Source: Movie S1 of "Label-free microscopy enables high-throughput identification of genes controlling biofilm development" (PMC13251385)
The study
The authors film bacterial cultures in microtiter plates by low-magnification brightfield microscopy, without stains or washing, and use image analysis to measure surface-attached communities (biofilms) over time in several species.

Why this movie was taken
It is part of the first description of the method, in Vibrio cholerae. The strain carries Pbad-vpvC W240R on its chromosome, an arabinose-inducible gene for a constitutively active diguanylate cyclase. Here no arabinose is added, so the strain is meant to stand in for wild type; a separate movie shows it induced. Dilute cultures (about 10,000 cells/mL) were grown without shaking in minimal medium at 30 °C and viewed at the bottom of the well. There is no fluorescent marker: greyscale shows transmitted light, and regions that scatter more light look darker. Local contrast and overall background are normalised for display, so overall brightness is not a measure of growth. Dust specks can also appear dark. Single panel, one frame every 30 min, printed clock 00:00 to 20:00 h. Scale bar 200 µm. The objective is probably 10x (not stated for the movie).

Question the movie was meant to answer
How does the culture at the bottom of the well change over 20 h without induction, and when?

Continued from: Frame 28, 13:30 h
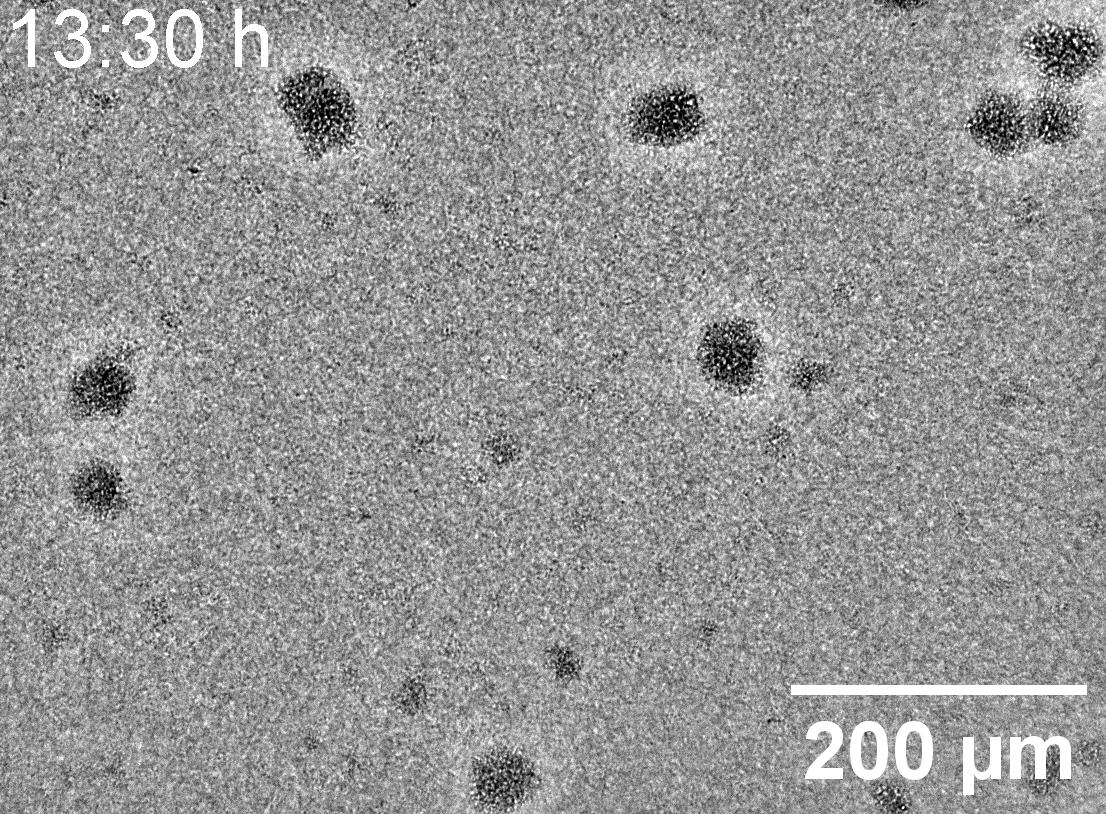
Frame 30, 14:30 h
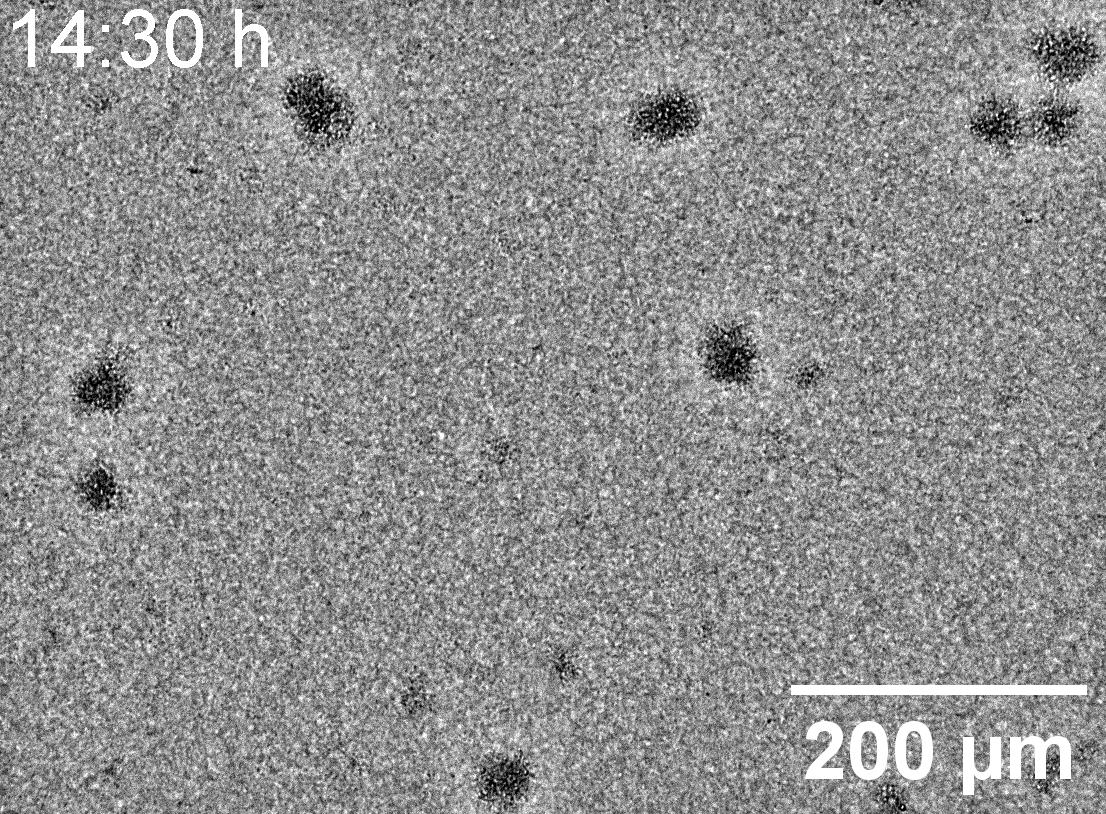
Dispersal is continuing, and the biofilm is now eroding inward from its edges. The large central colony shrinks from about 46-52 to 38-45 µm and the lower colony on the far side from about 36-39 to 28-33 µm, each losing roughly a third of its area in one hour. Both retreat by about 3-4 µm at the rim, while one elongated colony loses less. The three neighbouring colonies separate further.

Small clusters fare worst: several fade into the background, and the central colony's satellite is reduced to a faint remnant. Thin groups probably have few cells to lose and little matrix to hold them. This fading, with frayed rims and no obvious core densification, favours cell release over compaction.

A compact dust-like fleck stays sharp, so focus drift is an unlikely cause. Scattering by dense swimmers could still hide the thinnest remnants. Starvation or HapR signalling remains a plausible trigger, but the movie cannot distinguish them.

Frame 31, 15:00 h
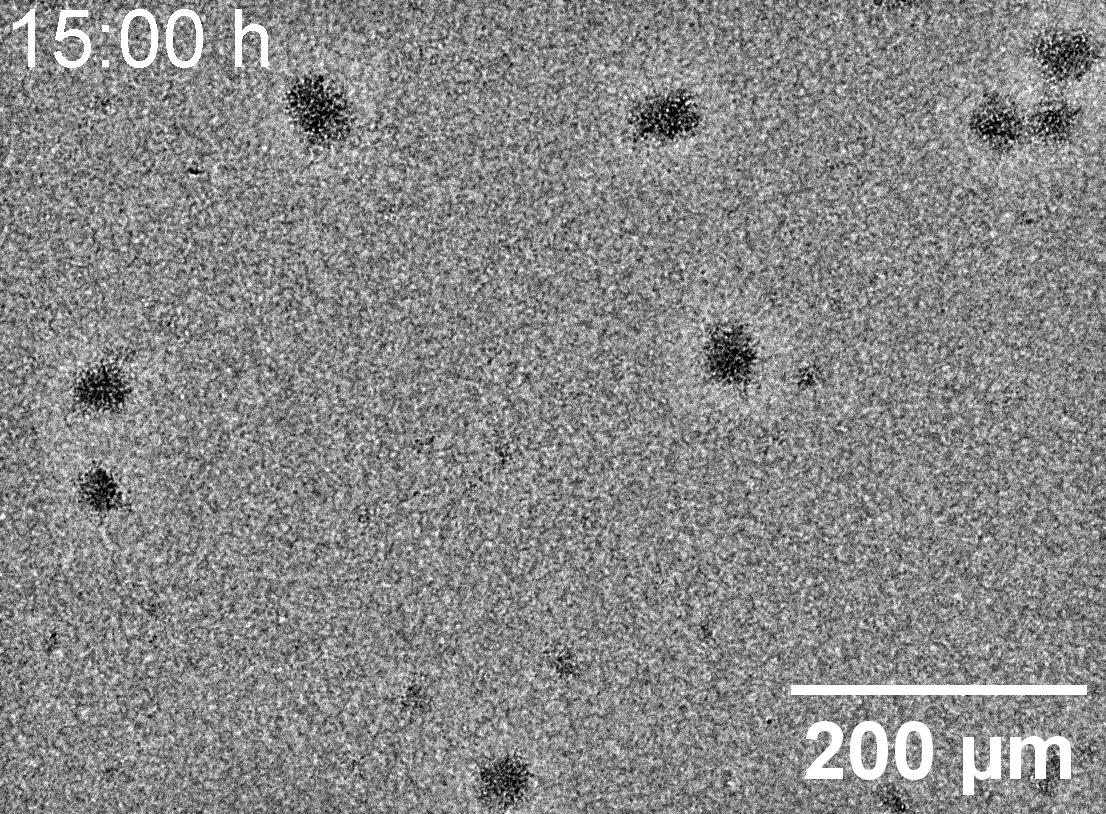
Dispersal has slowed at the rims of the larger colonies, leaving mainly the better-held cores. The central colony stays near 37 by 45 µm and the lower colony on the far side near 30 µm, so neither repeats the 3-4 µm retreat of the previous hour beyond measurement error. Most easily released peripheral cells have probably already gone. The remaining cells may be held by more matrix or tighter packing, neither of which brightfield can identify.

Loss has not stopped. The three neighbouring colonies look grainier and paler inside, most clearly the smaller one of the lower pair, so cells may now be leaving the interior or upper layers without much change in outline. This is the reverse of what compaction would predict, but one 30-min step against a textured background is weak evidence. Several thin clusters fade further, and the central colony's satellite persists only as a small remnant. No new colony founds itself to replace them.

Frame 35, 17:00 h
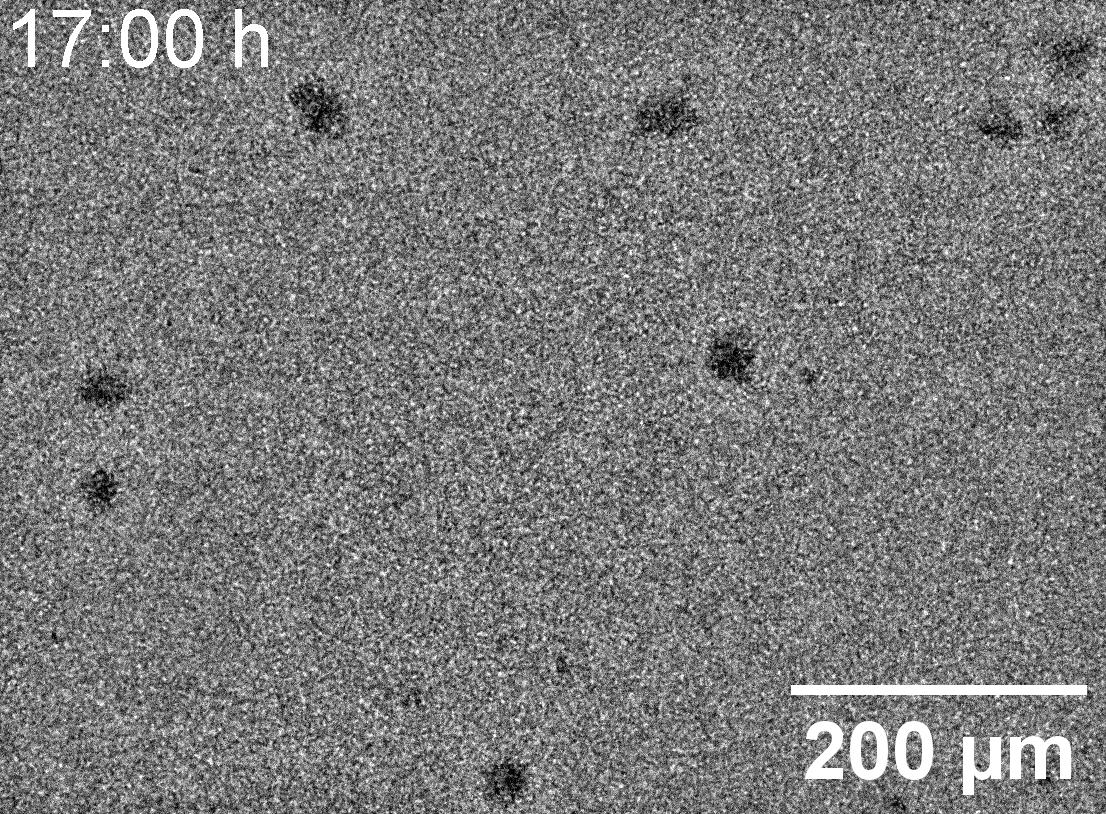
The remaining microcolonies keep losing cells, but slowly: dispersal has moved from rapid rim retreat to gradual thinning of the cores. From 15 to 16.5 h most colonies hold their place and outline; the three neighbouring colonies become somewhat smaller and paler, and thin clusters fade further. By 17 h the central colony measures about 32 by 36 µm, and the lower colony on the far side about 23 µm. No colony regrows.

Most of the apparent loss falls between 16.5 and 17 h, when all colonies pale together by roughly 20-40%. The dust-like fleck, which cannot disperse, fades by about a third around the same time but stays in place, so reduced contrast, from a focus shift or more scattering in the liquid, probably accounts for most of this step. Two of the three neighbours pale the most, about 40%, and may truly be the weakest, since they were already paling.

The surviving cores probably keep more matrix or tighter packing. Starving cells that divide little would not replace those leaving, though neither division nor matrix can be seen here.

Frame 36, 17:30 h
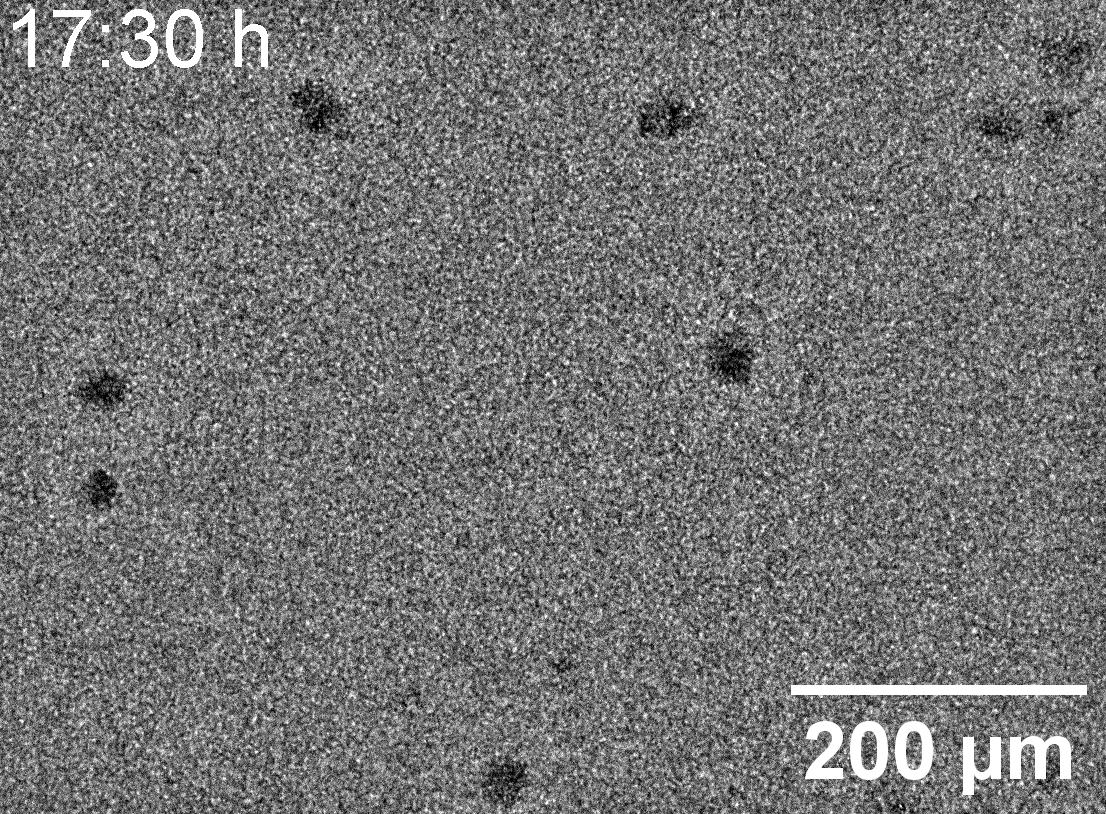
The larger microcolonies are holding on, with little net loss over this half hour. The central colony stays near 30 by 35 µm, the lower colony on the far side near 22-23 µm, and the others keep their places, so the cells still in these cores are probably the best held. The three neighbouring colonies remain the palest and grainiest, and the central colony's satellite sinks almost into the background. That fits continued release from thin groups, but the dust-like fleck is now only a faint trace too, so low contrast alone could make them look weaker.

Between colonies, the coarse mottling shows no features that clearly keep their places from one frame to the next. Moving cells in the liquid would do this, whereas a fixed carpet should leave some lasting pattern; image noise prevents a firm conclusion. No colony regrows and no new cluster is founded, so the culture shows no sign of returning to surface growth.

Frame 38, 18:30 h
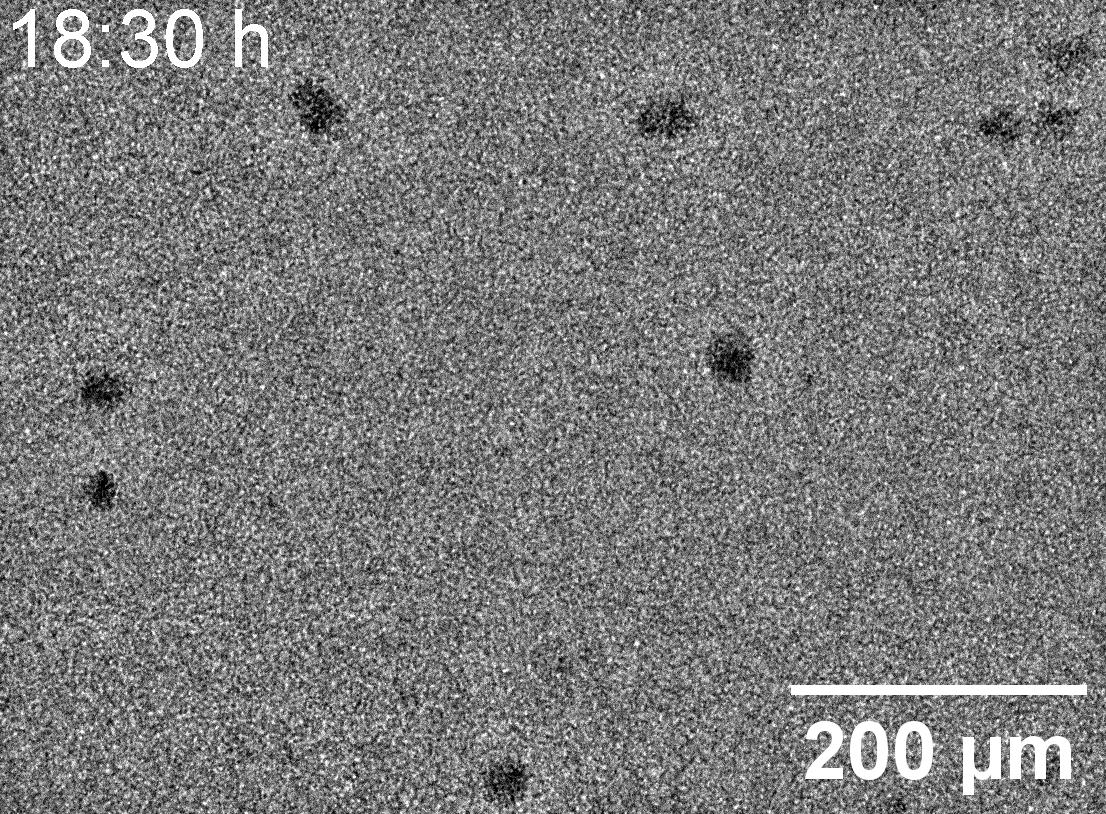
Dispersal has nearly stalled, leaving a resistant set of colony cores. Between 13.5 and 14.5 h the larger colonies lost about a third of their area; over this hour the central colony stays near 31 by 34 µm. The lower colony on the far side may narrow slightly, to about 20-22 µm, which is within measurement error. Even the three neighbouring colonies, the palest and apparently weakest, all keep their places without clear further loss.

Thin groups have the least left: the small cluster near the bottom colony fades further, and the central colony's satellite remains only as a faint trace.

The persisting cells are probably held by remaining matrix or tight packing, or lack the energy or signals to leave. A steady outline could also hide slow division balanced by release, but with no regrowth and no new clusters, a culture near stationary phase with little exchange seems more likely.

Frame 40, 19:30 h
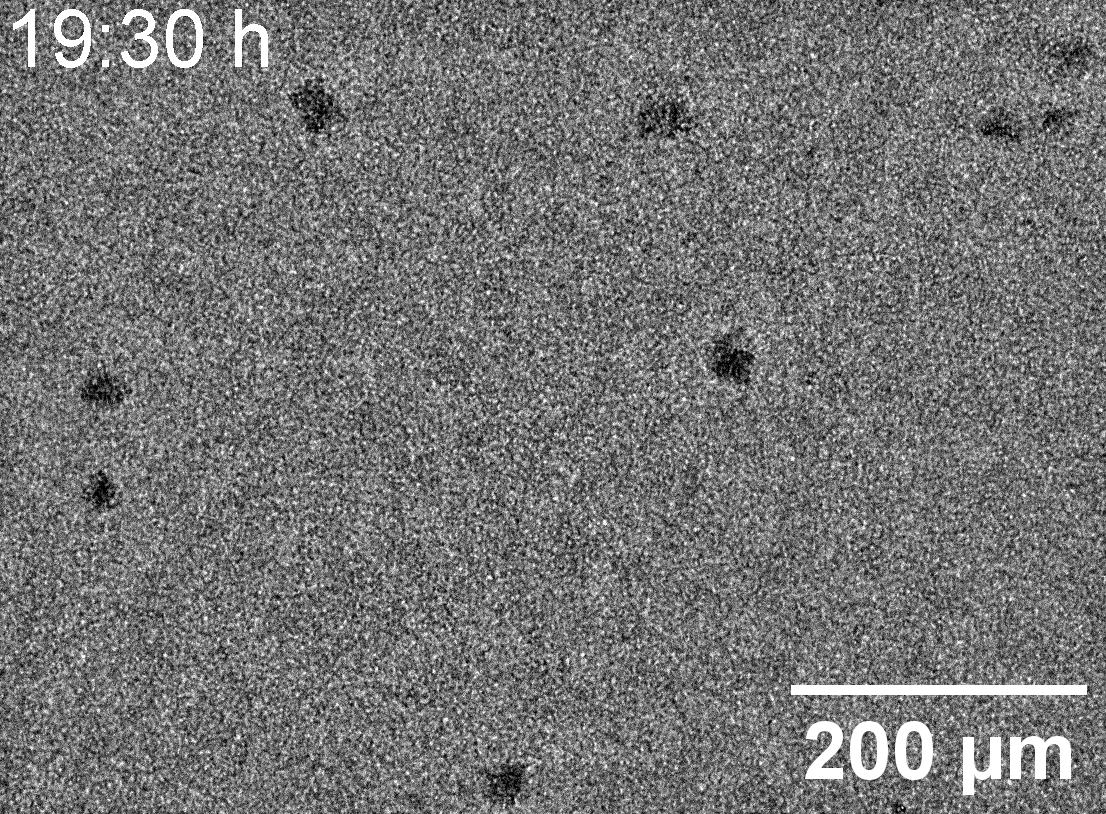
The resistant cores are still holding, with little loss beyond the thinnest groups. The central colony stays near 30 by 35 µm and the lower colony on the far side near 20-22 µm. All the larger colonies keep their places, so most of the remaining cells are still held to the floor or to each other.

The three neighbouring colonies show no clear further loss. The smaller of the lower pair looks slightly paler than at 18.5 h, but no paler than at 17.5 h, so the change is within the scatter from frame to frame. The small cluster near the bottom colony does sink into the background, and the central colony's satellite persists only as a weak trace. Weak matrix in these thin groups would explain why they have faded furthest, but their low contrast makes small losses hard to measure.

No colony regrows and no cluster is founded. The culture is probably near stationary phase, with little division to replace departing cells, although balanced division and release would look the same.

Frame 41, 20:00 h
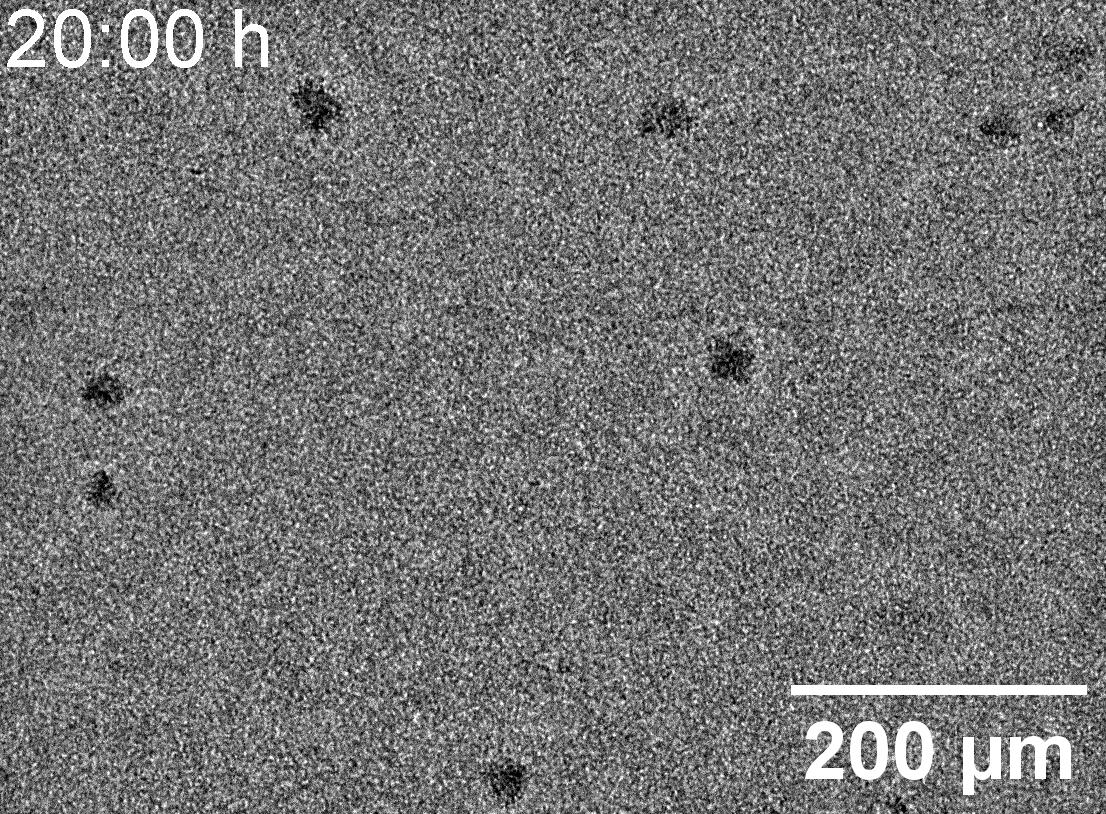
The culture ends in the same slow phase: resistant cores stay on the floor with no clear further loss. The central colony stays near 30 µm across, and the lower colony on the far side near 20 µm, with no change beyond measurement error. Among the three neighbouring colonies, the uppermost is the faintest but remains recognisable, and the lower pair persists; the small dimming in this half hour is shared by most colonies, so it does not show release. The small dark fleck below the upper-left colony lies where the dust-like fleck has been since 0 h, so it is not renewed colonisation.

Over 20 h, without induction, the strain makes only a transient biofilm: microcolonies are clear from about 4-5 h, peak near 11.5-12 h, disperse fastest between 12.5 and 14.5 h, then leave cores. Growth followed by release fits cyclic di-GMP and matrix genes remaining under the cell's own control, probably lowered by density or starvation, though the movie shows neither signal.

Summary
*Vibrio cholerae* swims to the well floor, attaches and divides beside its siblings to form microcolonies. In other work, high cyclic di-GMP drives matrix production, while dense or starving cells disperse; none of these signals is visible here.

Six founders landed within 2 h, several were already enlarging by 2.5 h, and they became rod clusters by 4–5 h. From 6.5 h many single cells arrived from the liquid, faster than division explains, and many contacts were brief. By 10–11 h colonies were widening and probably thickening within a near-continuous texture of cells. Part of that texture kept its place between frames, so much of it was attached. The central colony peaked near 50 µm wide at about 12 h. Colonies then eroded, fastest at 12.5–14.5 h, and thinned slowly, leaving stable cores of about 20–30 µm at 20 h. The shared paling at 17 h was probably mostly optical, since a dust fleck paled too.

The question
Without induction, the culture builds a transient biofilm: scattered founders by 2.5 h, microcolonies from 4–5 h, peak at 11.5–12 h, net loss from about 12.5 h, and slowly changing cores from about 17.5 h. In the companion movie with arabinose, several dozen clusters grow by 7 h, colonies stay in place to 23 h, and the cells between them keep a fixed pattern without mottling. That supports reading the loss here as dispersal under the cell's own control, and the mottling as swimmers. In other work, wild-type biofilms in minimal medium peaked at 8–9 h and dispersed by 12–13 h [PMC7768729]; here release is later and incomplete.

The answer is clear for the larger colonies: compare 0, 7, 13.5 and 20 h. It is partial for the whole culture: a fixed pattern between colonies weakens steadily and is gone by about 17 h, but swimmers could mask a thin layer, and normalised brightness cannot report total growth. It does not show why cells leave. One field per condition, without a true wild type, cannot exclude promoter leak or well-to-well variation.

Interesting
1. All nine main cores occupy sites colonised by 5.5 h, while small clusters founded later mostly vanish. The three late arrivals among the nine, at 4.5–5.5 h, include the palest at the end although they had reached sizes similar to the others. Colony age or founding mode may set resistance to release; the cause is uncertain. Tracking many colonies by founding time, with matrix-protein staining, would test it.

2. Erosion moves inward, then stalls, leaving the central core near its 7.5 h width. Older cells might keep more matrix, or starved cells might lose the ability to leave. I am moderately sure of the stall, since contrast also fell. Photoconverting early cells would reveal core age; matrix-protease mutants and fresh medium would separate the explanations.

3. Three groups of about 8–11 µm appeared ready-made within about 50 µm of one another between 4.5 and 5.5 h, beside a floating object that vanished. Settled clumps, perhaps pieces of one, may found colonies alongside single cells. This is tentative. Mixing two fluorescent strains, with imaging every few seconds, would show whether such colonies are clonal and how they arrive.

